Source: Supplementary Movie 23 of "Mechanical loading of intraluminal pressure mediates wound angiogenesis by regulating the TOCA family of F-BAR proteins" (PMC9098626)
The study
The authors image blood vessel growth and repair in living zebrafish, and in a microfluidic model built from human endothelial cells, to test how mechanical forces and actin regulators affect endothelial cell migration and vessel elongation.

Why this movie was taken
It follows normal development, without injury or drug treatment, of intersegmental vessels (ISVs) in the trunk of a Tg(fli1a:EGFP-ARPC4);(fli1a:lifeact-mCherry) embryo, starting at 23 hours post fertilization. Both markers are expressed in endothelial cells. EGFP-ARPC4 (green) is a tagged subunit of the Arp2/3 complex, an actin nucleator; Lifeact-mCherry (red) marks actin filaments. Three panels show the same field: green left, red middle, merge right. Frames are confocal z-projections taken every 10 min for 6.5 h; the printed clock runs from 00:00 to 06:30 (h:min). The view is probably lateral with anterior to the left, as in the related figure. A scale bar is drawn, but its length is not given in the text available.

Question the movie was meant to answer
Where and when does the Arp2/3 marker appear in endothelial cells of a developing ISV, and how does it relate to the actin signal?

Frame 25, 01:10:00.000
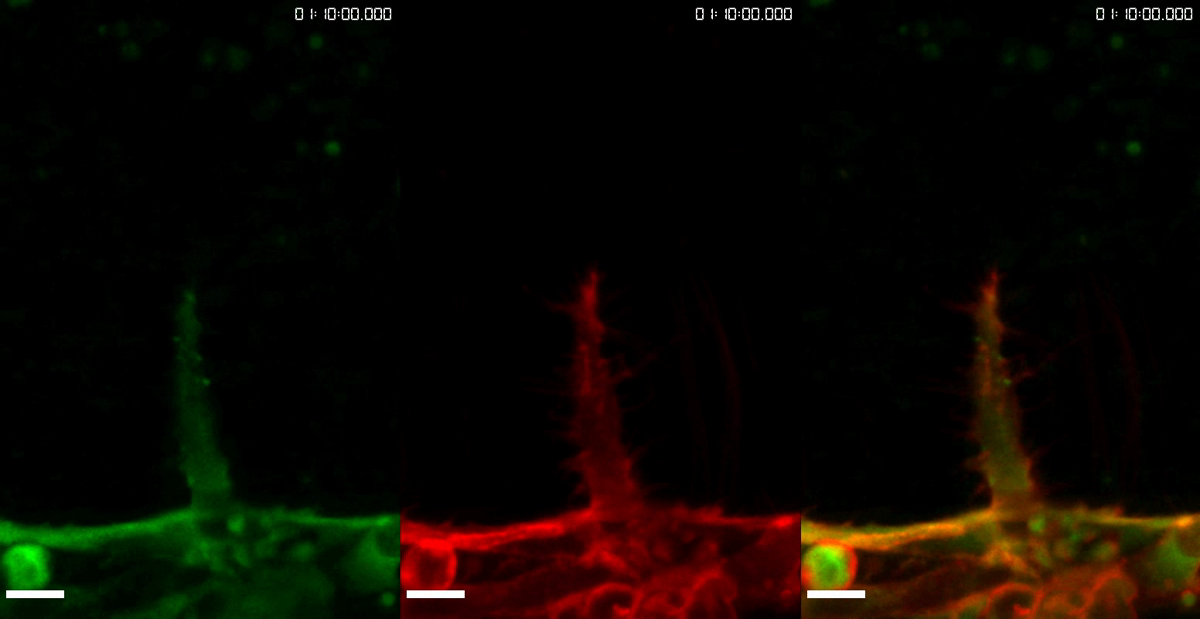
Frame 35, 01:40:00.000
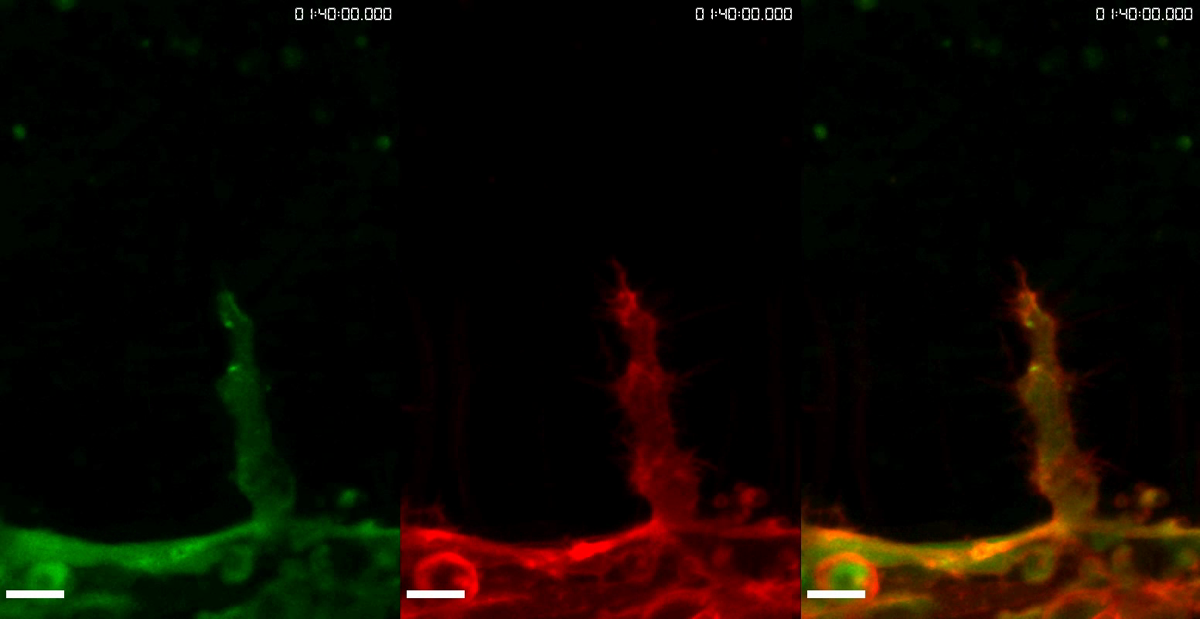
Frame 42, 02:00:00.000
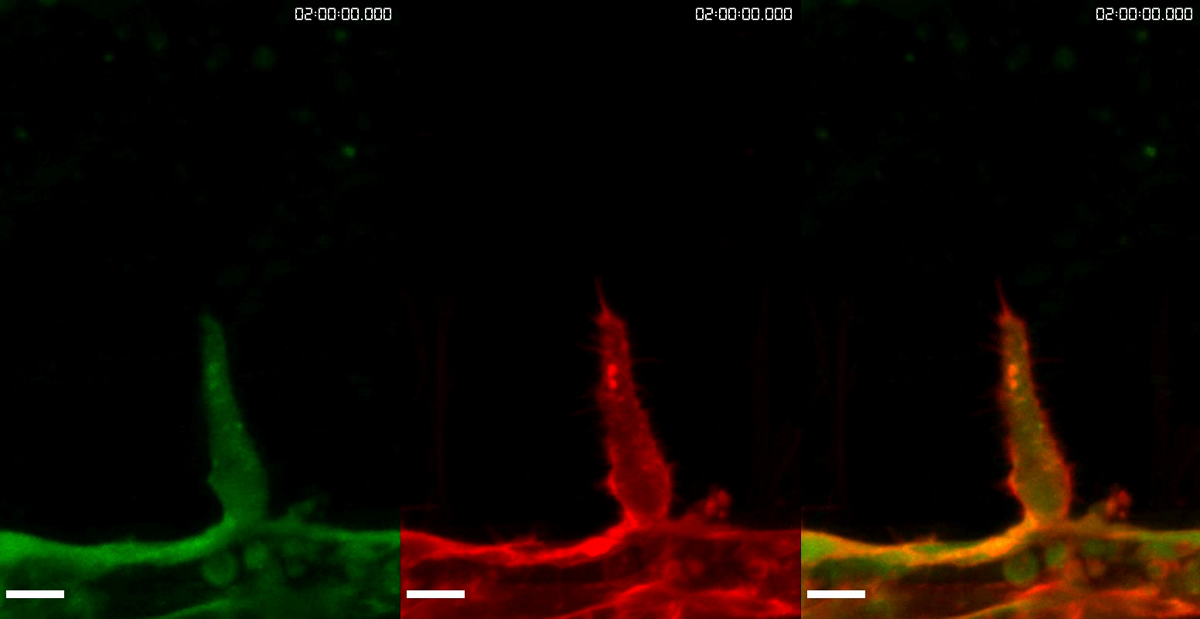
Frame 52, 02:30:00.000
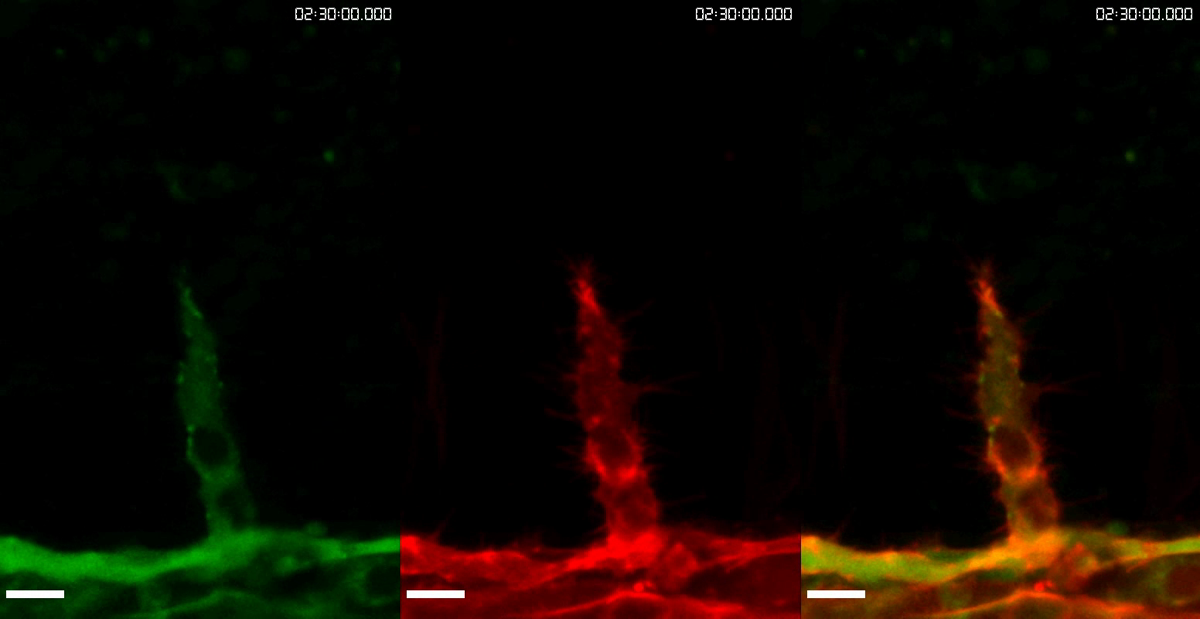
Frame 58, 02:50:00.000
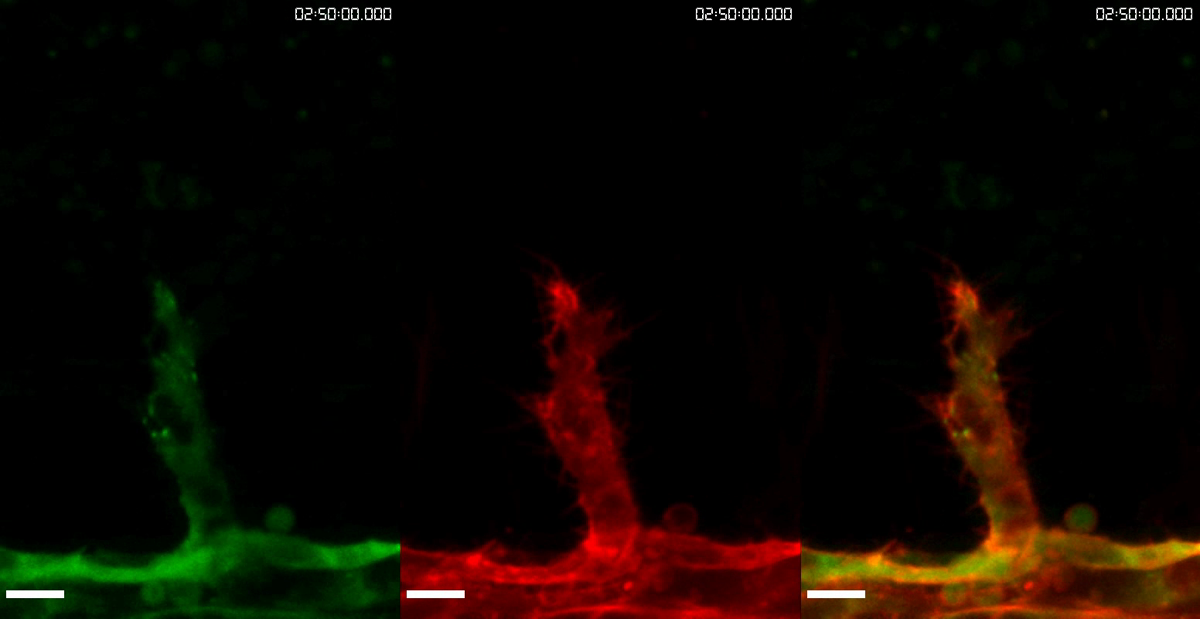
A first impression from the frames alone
Filopodia and ARPC4 spots disappear around a probable tip-cell division, then return. Seen: at 1:50 the cell carries long filopodia and some ARPC4 spots. By 2:00 it is a smooth cone, and by 2:10 the tip is blunt with a faint Lifeact fibre left ahead of it and nearly uniform ARPC4. At 2:20 two dark ovals lie on either side of a Lifeact band, and filopodia and ARPC4 spots are back by 2:20-2:30. Known: tip cells divide in ISVs, though the earlier notes cite work in which filopodial dynamics at the front changed little. Inference: Arp2/3 clustering and protrusion are switched off together during mitosis here, and the fibre may keep a track for regrowth.

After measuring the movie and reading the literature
Dividing vessel-tip cell pulls in its filopodia
In one growing zebrafish vessel, the leading cell appears to divide: for about 10-20 minutes it shortens and loses most of its thin protrusions and its spots of an actin-branching protein, and then both return.

The claim kept is about one cell. In the single division seen (1 of 1), filopodia and ARPC4 spots fall together to their lowest level and recover. Three tests it needs could not be run: a chromatin marker, an Arp2/3 activity readout, and faster imaging of more divisions.

A sprouting intersegmental vessel is led by a cell that migrates and may also divide. The movie stores copies of each image, so the episode is five time points. EGFP-ARPC4 is excluded from nuclei, which gives an indirect test. One dark oval at 1:50 fades at 2:00 and is absent at 2:10; two ovals flank a Lifeact band at 2:20. I take this as mitosis.

The solid tip retracts from 42.3 to 31.6 um above the aorta and returns to 40.3 um. Filopodial crossings go 15, 11, 3, 16; brightness-scaled ARPC4 spots go 16, 10, 3, 20. Across 29 images, 2:10 is the lowest for both. Aorta sharpness and brightness stay in their usual range.

Some measurements go against the strong reading. Stubs remain, so loss is partial. Whole-cell absolute spot counts do not fall at 2:00. Stricter or object-based filopodial counts are noisier and dip at other times. Brighter diffuse EGFP in a thicker cell masks some spots. In 15 published tip-cell divisions, filopodia at the front changed little (PMC4610218).

A thin Lifeact thread stays ahead of the retracted tip, and the new tip appears close to it. A comparison with other intervals did not separate guidance from a confined path.

No clear second division was found in Movies 24, 25 or 26. Sprouts in Movies 24 and 26 kept filopodia throughout. One unclear nuclear shadow in Movie 26 kept filopodia and was not counted.

The source paper does not report the event. Supplementary Fig. 13a jumps from 1.5 to 4 h; Fig. 5 concerns wounds.

Literature explains most of it. Less-protrusive zebrafish tip cells assemble a mitotic actin cortex, lose filopodia and retract, while elongated ones keep filopodia (PMC7619237). A mitotic shift from Arp2/3 to Dia is known in fly epithelium (PMC4359025), and respreading along retraction fibres in culture (PMC7614879).

What is left as new is small: ARPC4 spots dispersing in one dividing endothelial tip cell in vivo. 'Switched off together' is inference, since location is not activity. One-minute imaging with a histone marker in many dividing tip cells would decide it.

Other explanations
1. Focus, bleaching or display change: under 3%. Aorta sharpness and brightness stay in range and a fine thread is resolved at 2:10.

2. Non-mitotic retraction: about 4%. It does not explain one nuclear shadow lost and two formed around a Lifeact band. Also, no comparable dip occurs in the other 28 images.

3. A second nucleus moving in from the aorta: about 3%. It does not explain the absence of nuclear shadows at 2:10.

4. ARPC4 spots masked by a thicker cell with brighter diffuse EGFP (median 32 to 49): about 25% contribution. For it: whole-cell absolute counts did not fall at 2:00. Against it: absolute counts fell at 2:10 (10 or 11 to 4).

5. ARPC4 spots are filopodium-base or endocytic structures lost with the protrusions, with no separate regulation of Arp2/3: about 45%, not excluded.

6. Regrowth near the thread only because the path between somites is confined: at least 50%, not excluded; the a check offsets do not separate it from guidance.

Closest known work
Nearest: PMC7619237 (opened, passages and figure legends). Zebrafish ISV tip cells with Lifeact; less-protrusive cells gain mitotic cortical F-actin, fully disassemble filopodia and rapidly retract, while elongated cells keep active filopodia. Same: vessel, cell type, retraction, filopodial loss, cortical actin. Differs: no ARPC4 marker in the passages read.

PMC4610218 (opened, passages): dividing tip cells (n = 15) round up, but filopodial dynamics at the front were not markedly changed. This speaks against generalising from the present cell.

PMC4359025 (opened, passages): mitotic switch from Arp2/3 to Dia in fly epithelium. Same direction; no filopodia, other tissue.

PMC7614879 (opened, passages): retraction fibres guide respreading in culture. Same idea; not endothelial, not in vivo.

PMC10331462 (abstract in search only): Arp2/3-dependent protrusions form at mitotic entry in fly neuroblasts, a contrary case.

Left as new: only the dispersal and return of EGFP-ARPC4 spots in one dividing endothelial tip cell in vivo; not found in 8 searches of open papers.

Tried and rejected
First count merged sprout and aorta and showed no usable spot drop; replaced by a sprout-only mask. A stricter filopodial threshold (20) in a check also dips at 1:40-1:50 and 3:00-3:10, so it is noisier (8 px: 6, 10, 2, 3, 4 for 1:40-2:20; 3 at 3:10). My object-based filopodia count is also low at 1:40 and 3:10 (3 objects, against 1 at 2:00 and 2:10). An earlier idea that ARPC4 loss lags filopodial loss was dropped: rim-only spots are already 0 at 2:00. Tip lengths at frames 28, 32, 52, 55, 58 in a check used a wrong roof line. The thread-guidance test did not discriminate. In Movie 26 at 0:30 a nuclear shadow is unclear; filopodia stay and no clear daughter pair with an actin band appears, so it was not counted; if it were a division it would be a case against.

